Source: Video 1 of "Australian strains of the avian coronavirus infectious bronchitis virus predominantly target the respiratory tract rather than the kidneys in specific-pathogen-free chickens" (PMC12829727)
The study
The authors inoculate 2-week-old specific-pathogen-free chickens with one of six Australian strains of this avian coronavirus, or with virus-free medium as a control, add uninfected in-contact birds to the infected groups, and compare tissue lesions, viral genome load and tracheal ciliary activity.

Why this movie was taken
It is one of two example videos illustrating how tracheal sections were scored for ciliostasis (complete absence of ciliary movement). Cross sections of the upper trachea (tracheal rings) were collected at euthanasia into viral transport medium, kept at 37 °C in 5% CO2 in air, and examined at 40× magnification on an inverted microscope. The movie shows part of one tracheal section in a single round field of view. No stain or fluorescent marker is described for this assay, so colours are not reporters. The bird's group, virus strain and sampling day are not given for this clip. Frame interval, playback speed and scale are not stated, and no clock or scale bar is visible in the first and last frames.

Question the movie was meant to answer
Is ciliary movement present or absent in this tracheal section?

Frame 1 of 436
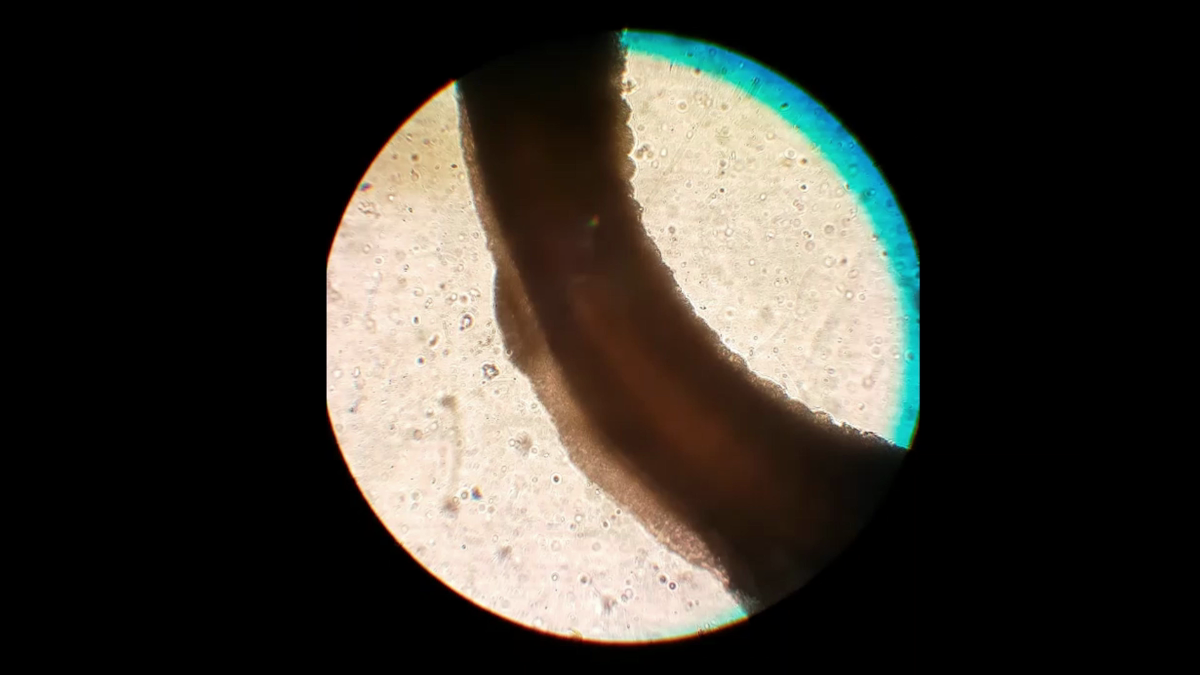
This is an arc of chicken trachea kept alive in medium. Its concave edge is the luminal mucosa and its convex edge the outer connective tissue, which shows as a thinner, more translucent strip. The thick wall between them probably includes the cartilage ring and blocks most of the light, so cells inside it can't be seen. In a healthy bird, the pseudostratified epithelium lining the lumen carries ciliated cells among mucus-secreting cells. Dynein motors slide the axonemal microtubules using ATP, and the cilia beat in coordinated waves that sweep mucus and trapped microbes toward the larynx. Infectious bronchitis virus is known to infect ciliated and mucus-secreting cells, and the resulting loss of cilia or of whole cells stops this clearance. The assay asks whether that motor activity persists here, although this bird's infection status is not given.

At this moment the mucosa still forms a continuous border, but its luminal outline is finely scalloped. That could reflect mucosal folds, bulging or shedding cells, adherent mucus, or cutting. Individual cilia are not resolved, and a still image cannot show beating. Small round bodies, probably loose cells and debris, lie both in the lumen and outside the ring; if cilia are active, those near the luminal edge should be stirred or carried along, and the edge itself should flicker.

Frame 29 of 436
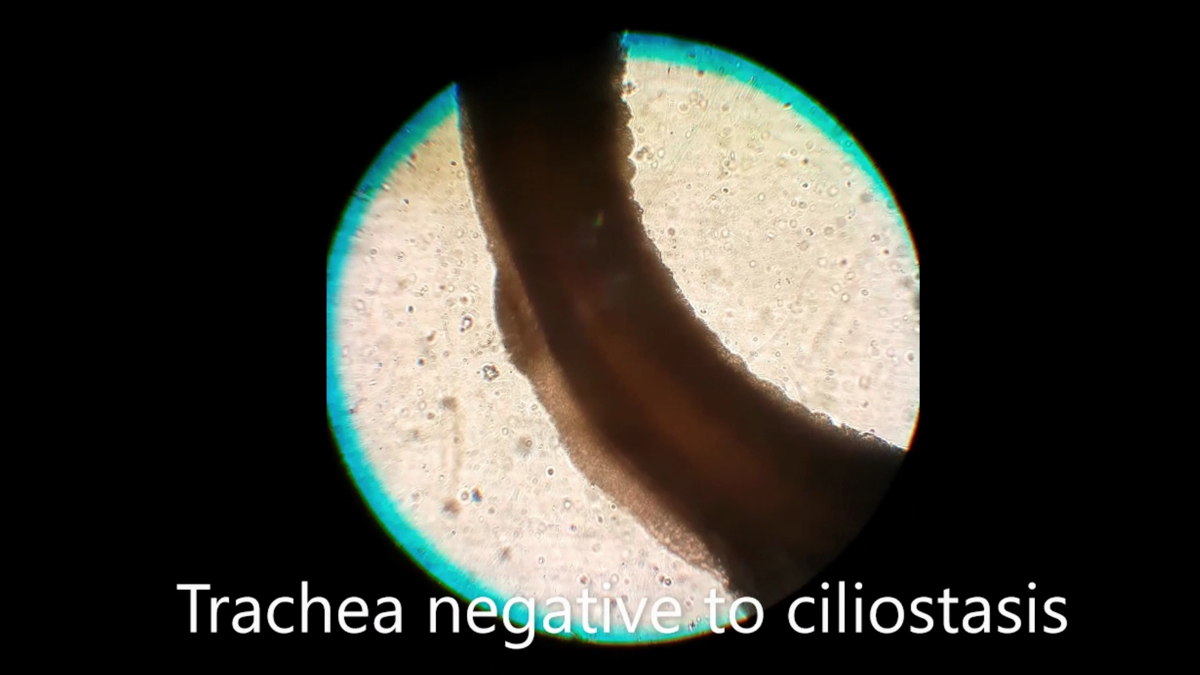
Cilia on the lumen-lining epithelium are probably beating: between neighbouring frames the luminal border flickers in fine patches, while the unciliated outer surface in the same frames stays much steadier. The authors' caption now classes the section as negative for ciliostasis, which agrees. Such flicker implies intact axonemes and enough ATP to drive dynein in the warm medium. Because ciliostasis here means complete absence of movement, the score does not show that every ciliated cell is active or that the bird was uninfected.

The scalloped outline itself holds, with no visible shedding or contraction, so the scallops are stable surface relief and the movement is confined to a thin fringe. Outside the ring most loose bodies have probably settled on the dish, but some ride a stream that runs in one direction along the outer wall. In the lumen most bodies stay put and a few creep. The medium is therefore moving. The outer surface carries no cilia, so that stream could be return flow from the lumen, convection or handling; its direction alone cannot tell which.

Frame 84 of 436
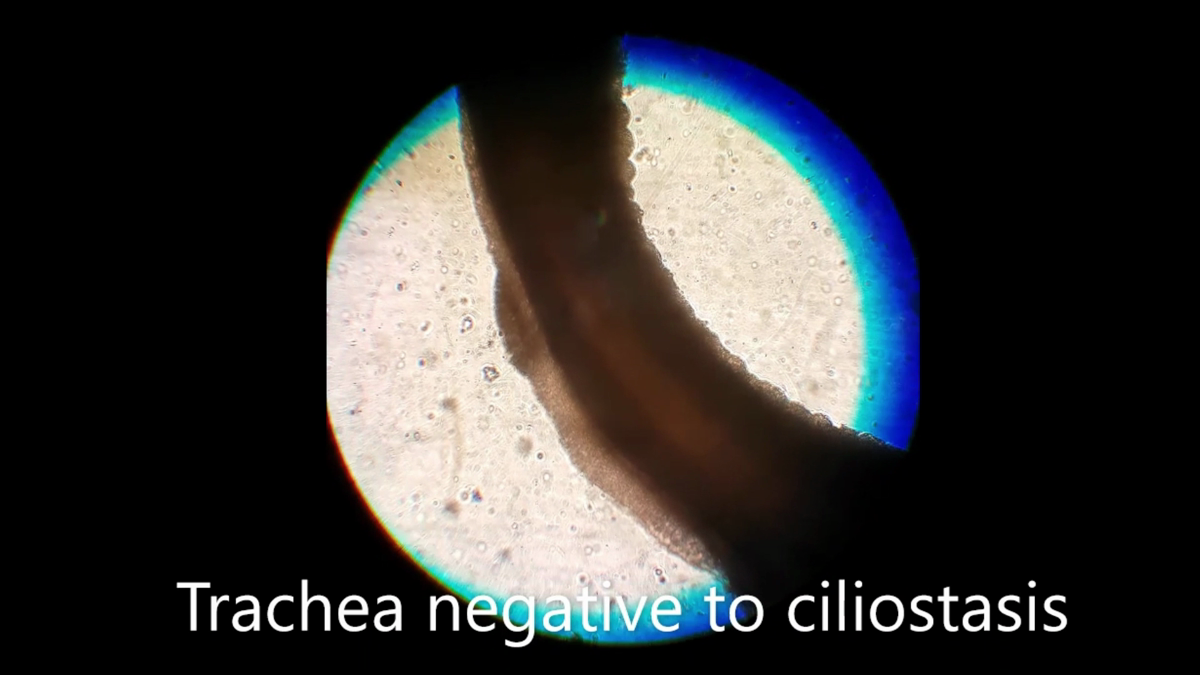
The cilia now show a rhythm: over this interval patches along the luminal border brighten and darken about once every seven frames, a cycle missing from the unciliated outer wall in the same frames. Repeated dynein-driven strokes are the best explanation, because drift of the whole view would affect both edges. Individual cilia are still not resolved, and without a known frame rate the cycle cannot be turned into a beat frequency. Strokes faster than the camera can follow would also appear slowed.

The epithelium stays attached, and the small clump beside the mucosa does not move although cilia beat along this border. It is probably tethered by mucus or stuck to the dish. Geometry matters too: in the intact airway, cilia drive mucus along the tracheal axis, which in a cross section runs toward or away from the viewer, so beating need not carry bodies along the edge. A few free bodies in the lumen drift slowly, while those in the stream outside the ring keep moving in one direction along the wall.

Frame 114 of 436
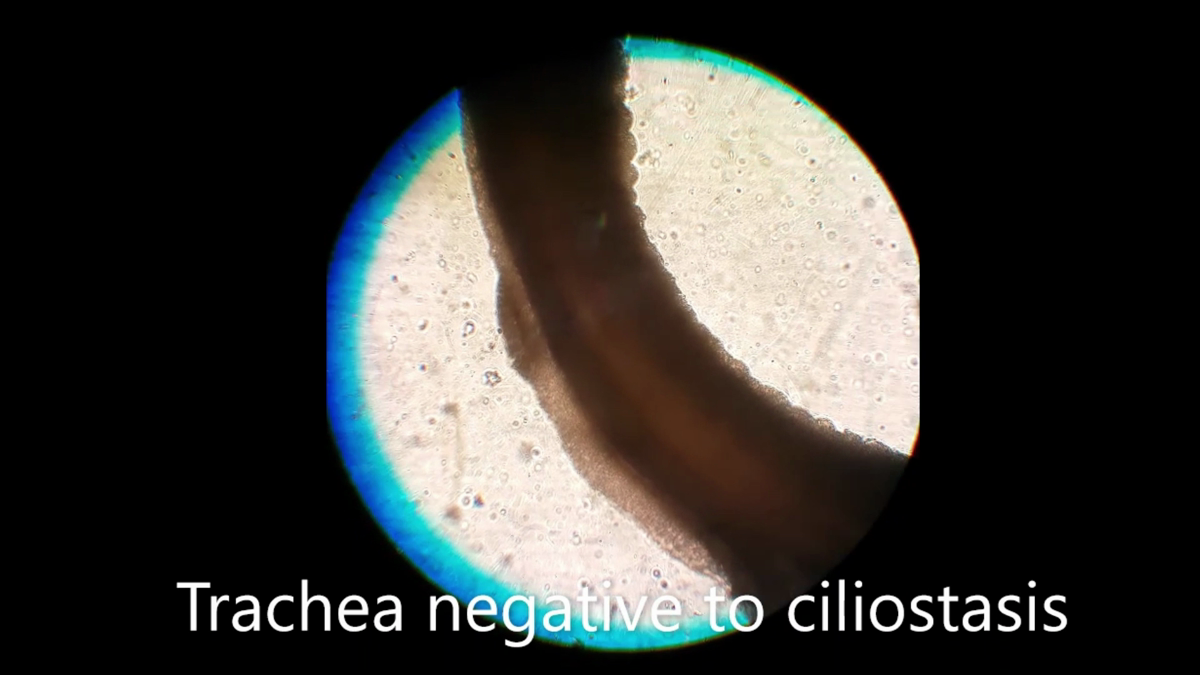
The cilia keep beating along the luminal border, which goes on flickering in patches while the scallops beneath stay fixed and no cells come away. The epithelium is therefore both attached and active over this interval. The two need not go together, since in other airway infections ciliated cells can stay attached after their cilia have stopped or been lost. The lumen looks brighter at its far side only because the light path through the eyepiece shifted, so this is not mucus being cleared.

Most bodies in the lumen, and the clump beside the mucosa, stay where they were, while a few creep in different directions. That suggests weak, swirling flow at several depths and no strong current in the plane of the section, as expected if cilia push mainly along the tracheal axis. Outside the ring, loose bodies still travel together along the wall among settled neighbours, faster than those in the lumen.

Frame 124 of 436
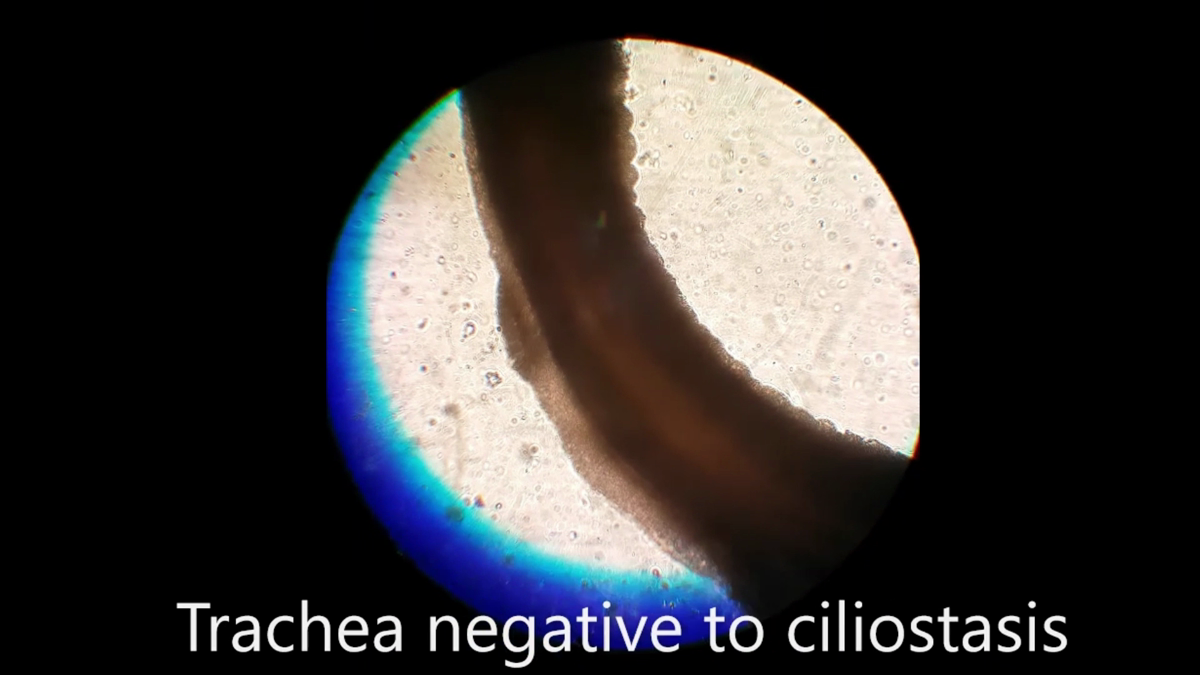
The luminal border keeps flickering over these ten frames while the mucosal outline and its scallops stay put, so ciliary movement continues without any change in tissue shape. The spreading dark rim is an eyepiece light-path shift, not material moving in the medium.

The scale of the motion fits cilia. Airway cilia are only several micrometres long (about 10 µm in isolated mouse tracheal cilia; PMC11312401), while the tracheal wall is probably hundreds of micrometres thick, so a beating layer would appear only as a thin fringe whose brightness changes against an opaque edge. Dynein can bend those cilia many times without moving the mucosal outline. The surrounding fluid is not quiet: outside the ring some bodies continue along the wall while settled ones stay behind. Such drift is too slow and smooth to account for frame-to-frame flicker limited to the epithelial surface.

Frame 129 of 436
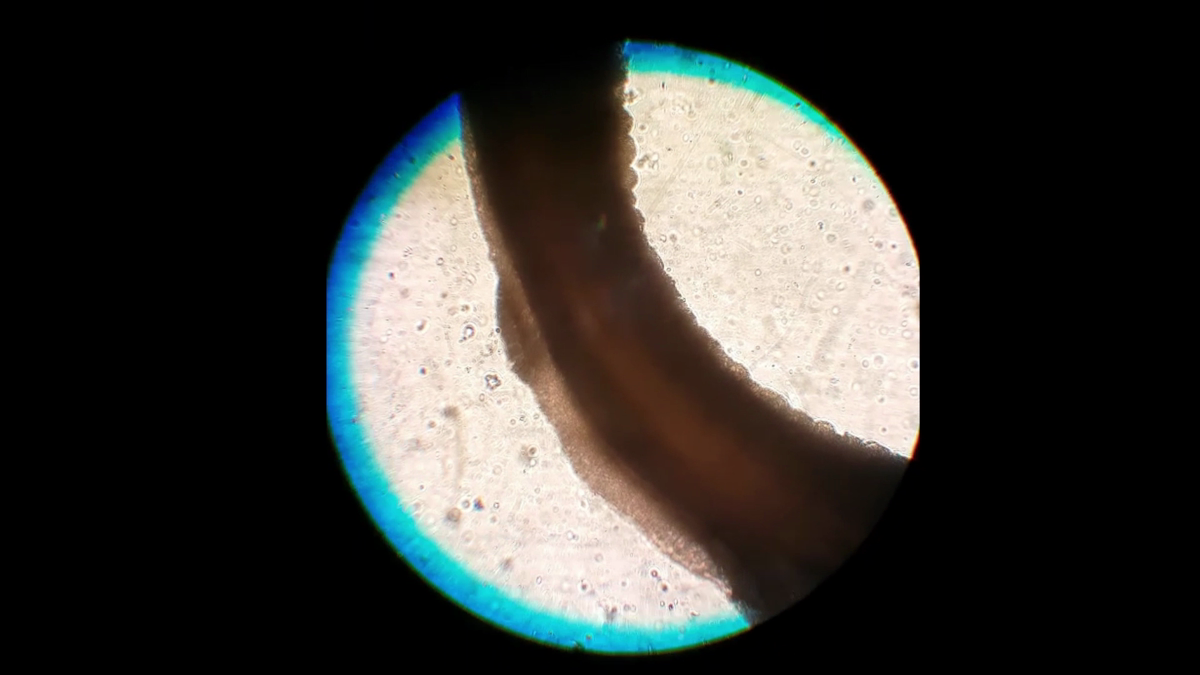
The luminal border goes on flickering through these few frames, while the wall stays still and no cell detaches. The still wall says little about tissue health, because birds have complete cartilage rings that hold the airway open whether or not the epithelium is working.

The outer connective tissue carries no cilia, so it serves as a built-in comparison. Its long lower edge is much steadier than the luminal border at the same moment, which ties the flicker to the ciliated side. Transport gives the opposite picture: bodies drifting outside the ring share a direction along the wall and move faster than the few creeping in the lumen. Bulk flow is therefore a poor guide to where cilia beat in this cut ring. It may be driven by the lumen and return outside, or come from convection, whereas the flicker lies on the epithelium itself.

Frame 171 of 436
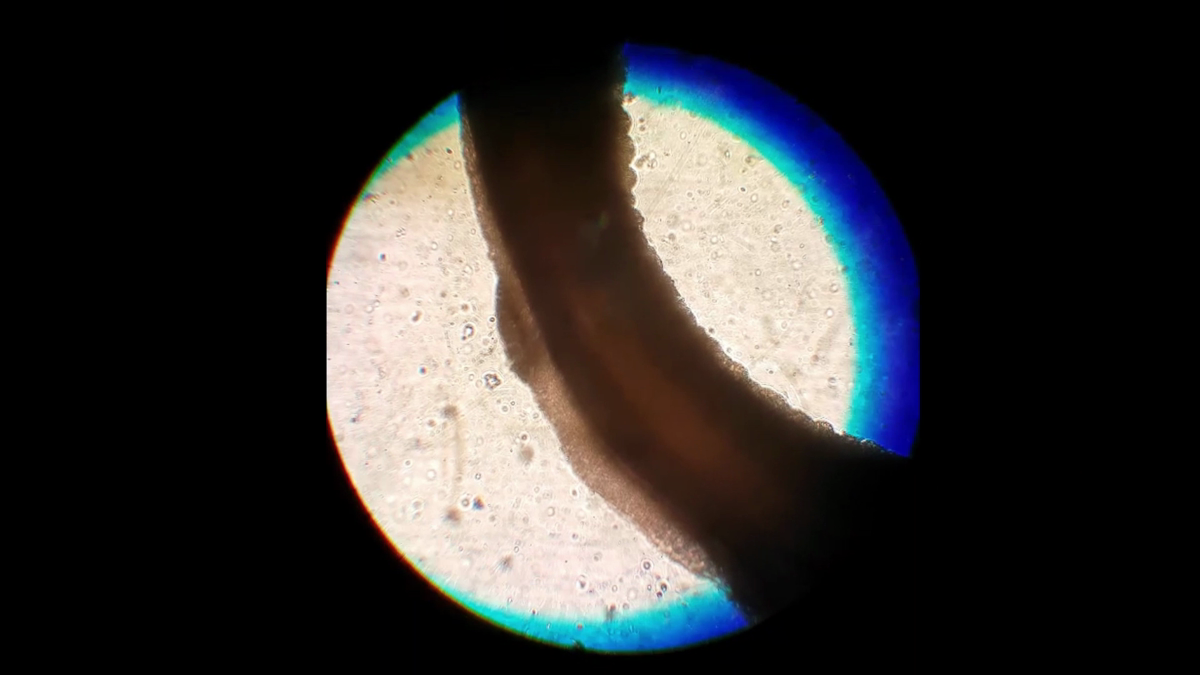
The cilia continue their rhythm, with the luminal border flickering at about one cycle every seven frames, as before. The steady period over successive intervals suggests sustained beating and not a brief disturbance of the dish. The dark rim closing over the lumen is another shift in the eyepiece light path, so it does not mean that bodies there have been cleared.

Small translucent bulges along the border persist, neither growing nor pinching off. They may be mucus, the tips of mucosal folds or swollen epithelial cells; without cell outlines, they cannot be read as damage from infection. They hold their shape while the surface around them flickers, so they are probably anchored, as the clump beside the mucosa also seems to be. A few free bodies in the lumen creep, and the stream outside the ring carries others along the wall.

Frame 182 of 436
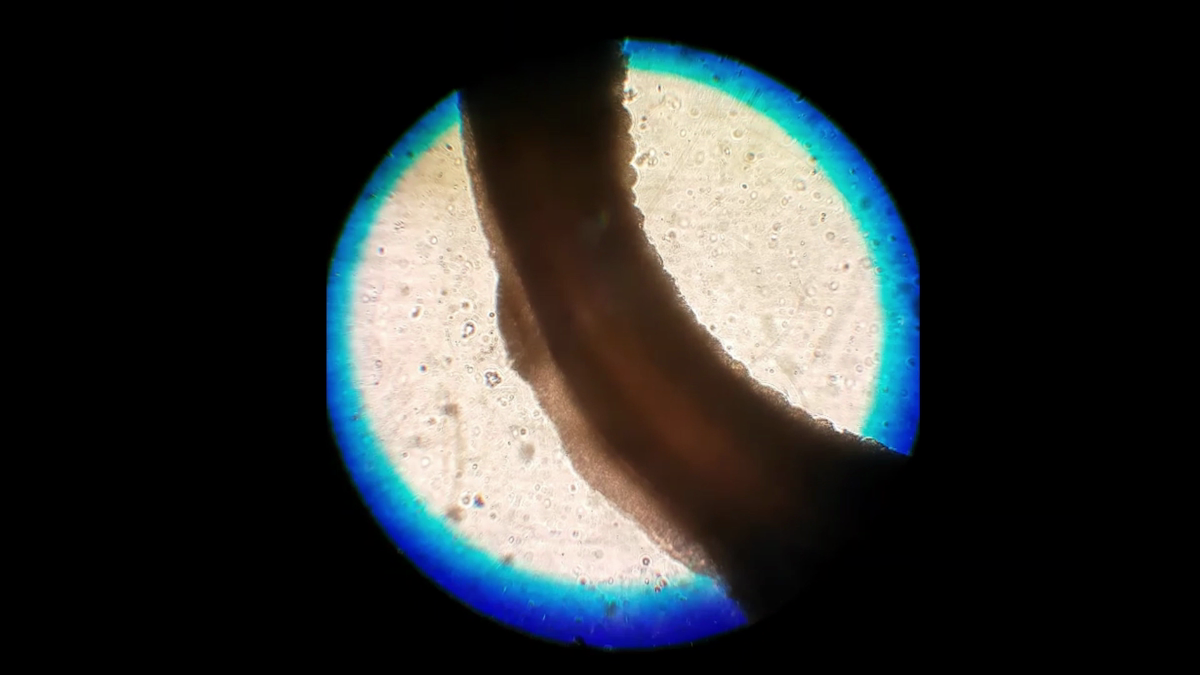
The cilia keep working: the luminal border flickers while the mucosa holds its scallops and bulges and the clump beside it stays attached or settled. As the eyepiece light path recentres, bodies at the far side of the lumen come back into view, which supports the earlier reading that the dark rim had hidden them.

With more of the lumen visible, bodies close to the mucosa can be compared with those far from it. Flow driven by cilia should be strongest at the surface and weaken with distance, yet the few drifting bodies are no more common or faster near the epithelium. The simplest reading is that most bodies near the wall have settled or are held in mucus, and that the stroke pushes fluid mainly along the tracheal axis, out of this plane. Lack of a gradient therefore does not argue against the beating seen as flicker.

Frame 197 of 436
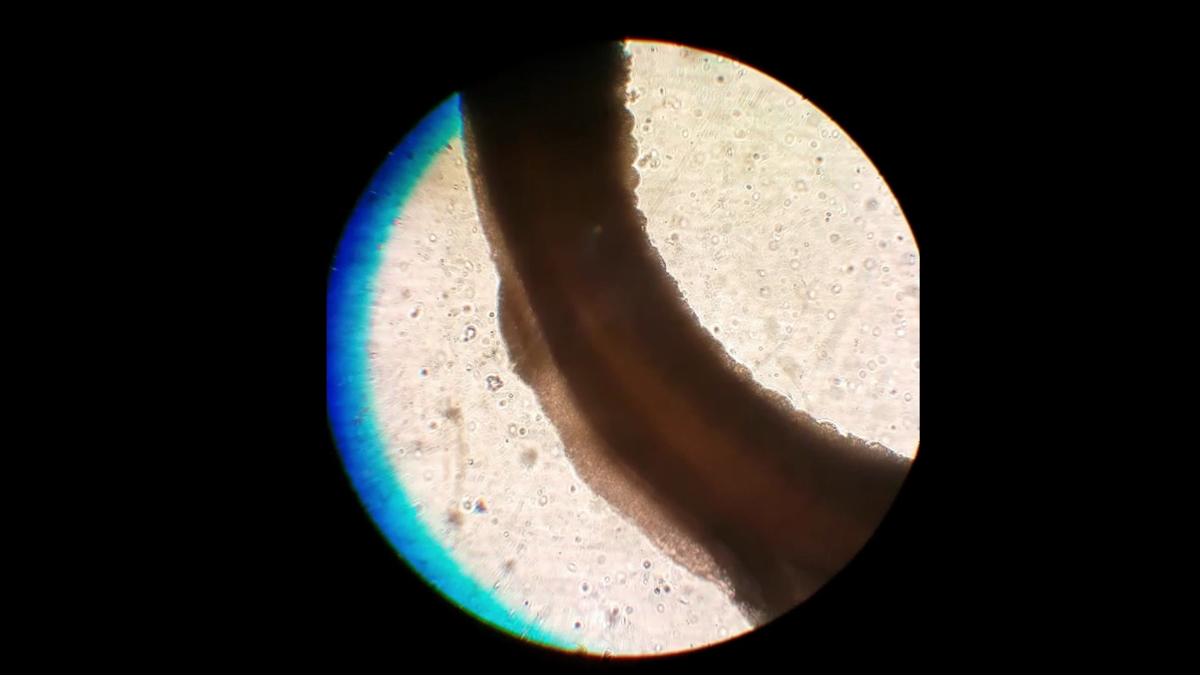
The ciliated border keeps flickering above an unchanged mucosa, with the scallops in place and no cell detaching. The better light shows small rounded bulges continuing along the mucosa to the edge of the field. Relief repeated over such a long stretch suits mucosal folds or the mucous glands known to lie within the chicken tracheal epithelium better than one focal lesion, although widespread epithelial swelling would look similar.

The wall also transmits some light along a band parallel to its surfaces, so it is not uniformly opaque. This band is probably the cartilage ring, whose sparse cells and water-rich matrix usually pass light better than dense mucosa. It bears no cilia and shows no matching flicker, so the movement behind the authors' score lies in the thin luminal fringe. Outside the ring, some loose bodies still travel along the wall past settled ones.

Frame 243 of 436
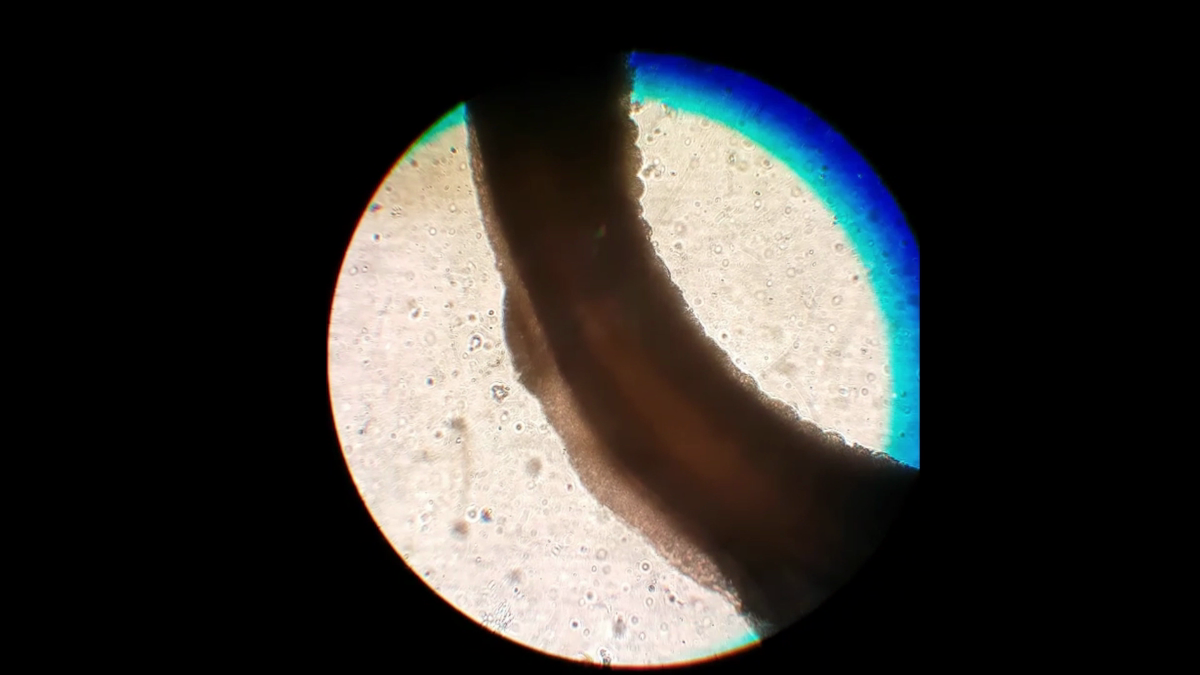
A granular cluster now enters the field outside the ring, carried by the stream that has been moving smaller bodies along the outer wall. It looks like many tiny bodies held together, probably shed cells or debris bound in mucus, though its origin is out of view. It travels with its surroundings in one direction, so it is being carried and is not swimming.

The section itself shifts slightly with the view and shows no contraction, while the luminal border keeps its seven-frame flicker. In other airway preparations, ciliated cells that detach alive can keep beating and make themselves spin or swim. Outside the ring the shared direction gives no sign of that. In the lumen, the few drifting bodies take different and sometimes curved paths. Weak swirling at several depths is the likelier cause, but an occasional motile cell is not excluded, and spinning in place would be missed at this scale.

